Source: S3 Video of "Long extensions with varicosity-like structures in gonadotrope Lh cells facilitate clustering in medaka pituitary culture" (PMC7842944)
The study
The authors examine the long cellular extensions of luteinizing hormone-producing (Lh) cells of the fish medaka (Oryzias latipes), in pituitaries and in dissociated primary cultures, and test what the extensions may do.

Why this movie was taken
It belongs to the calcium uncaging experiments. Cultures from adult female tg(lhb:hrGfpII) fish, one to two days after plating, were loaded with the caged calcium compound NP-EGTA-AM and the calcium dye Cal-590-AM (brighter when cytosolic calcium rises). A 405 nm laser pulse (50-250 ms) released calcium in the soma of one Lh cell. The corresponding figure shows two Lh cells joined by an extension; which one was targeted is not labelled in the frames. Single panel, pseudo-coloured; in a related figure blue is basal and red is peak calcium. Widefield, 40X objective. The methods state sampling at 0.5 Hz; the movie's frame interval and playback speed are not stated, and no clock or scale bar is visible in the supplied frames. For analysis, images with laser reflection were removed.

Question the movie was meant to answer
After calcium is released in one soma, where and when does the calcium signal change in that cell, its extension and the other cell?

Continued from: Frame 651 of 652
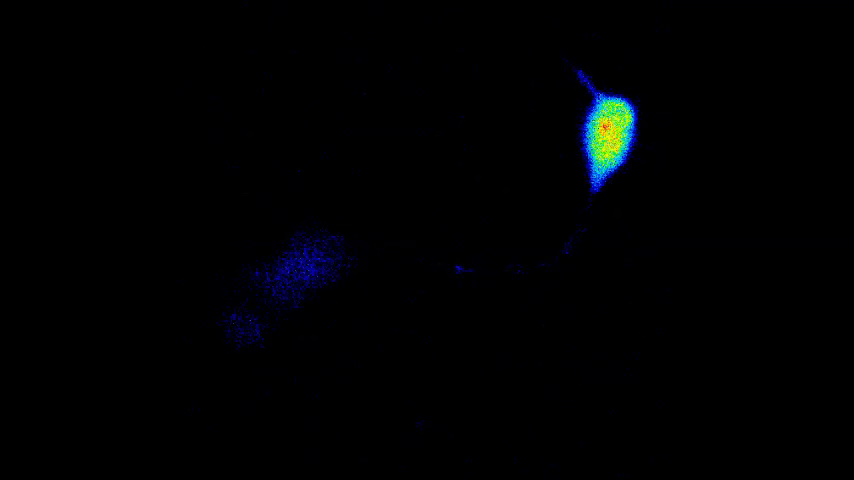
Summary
One Lh cell, the probable uncaging target, undergoes a steep calcium rise that spreads outward along its thin extension. Its Cal-590 signal drifts slightly down through frame 81 and roughly doubles by frame 83, as expected from NP-EGTA photorelease. The soma loses about a third of the rise by frame 85, then declines very slowly, faster after about frame 543. Buffers, continuing entry or store release probably offset clearance by pumps and exchangers.

Calcium, or calcium-bound dye, enters the near extension by frame 85, passes the bend by frame 107 and reaches the swelling nearest the partner by frames 123-129. As far as the middle swellings the timing fits buffered diffusion; the last stretch is faster, so local amplification is possible. The far signal later fades, well before the soma's.

The partner's end facing the extension then gains signal, about 20% above its pre-pulse level at frames 139-183, and eases back by about frame 289. The rest of the partner does not rise. At frame 651 the source's signal is near its starting range, but the dim cells lost roughly a third of theirs, so bleaching may hide residual calcium. Frame numbers cannot be converted safely to seconds.

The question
The movie largely answers it. In the source cell, the soma rises between frames 81 and 83, peaks, falls quickly, then declines slowly. In the extension, the near part rises by frame 85, beyond the bend by frame 107, and close to the partner by frames 123-129.

In the other cell, a small, local rise begins at the contact side from about frame 131, just after the signal nears its edge. It fades into the soma and is temporary; no cell-wide response follows. The order fits transfer, and fish Lh cells can be coupled by gap junctions [PMC4815020], but local entry at the contact, or an extension ending lying over the partner, would look the same. The target, pulse time and true frame interval are unmarked, so absolute delays cannot be given.

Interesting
1. The source soma loses its patchy interior at the rise, and the pattern has not returned at frame 651, although overall signal is near its starting range. Organelles may have released dye or calcium, or changed position; focus could contribute. Confidence: moderate for the change, low for the cause. Test with ER and mitochondrial calcium sensors, a ratiometric cytosolic sensor and z-stacks.

2. The extension carries its signal in beads that move: two middle swellings (frame 129) draw together and merge into one streak (289-341), then a compact spot (651). Moving cytoplasm or organelles, or calcium-dependent cytoskeletal change, could explain this. Confidence: high for the merging, low for the cause. Test with a calcium-insensitive volume marker and organelle labels.

3. The short process holds its tip steady before the pulse, then loses almost half its length by frame 475 and reshapes from bulb on a neck (289) to irregular tip (417) to slim process (651). Calcium may drive actin remodelling, but laser damage could too. Confidence: high for retraction and reshaping, low for cause. Test with an actin reporter, laser-only controls without NP-EGTA, and actomyosin inhibitors.

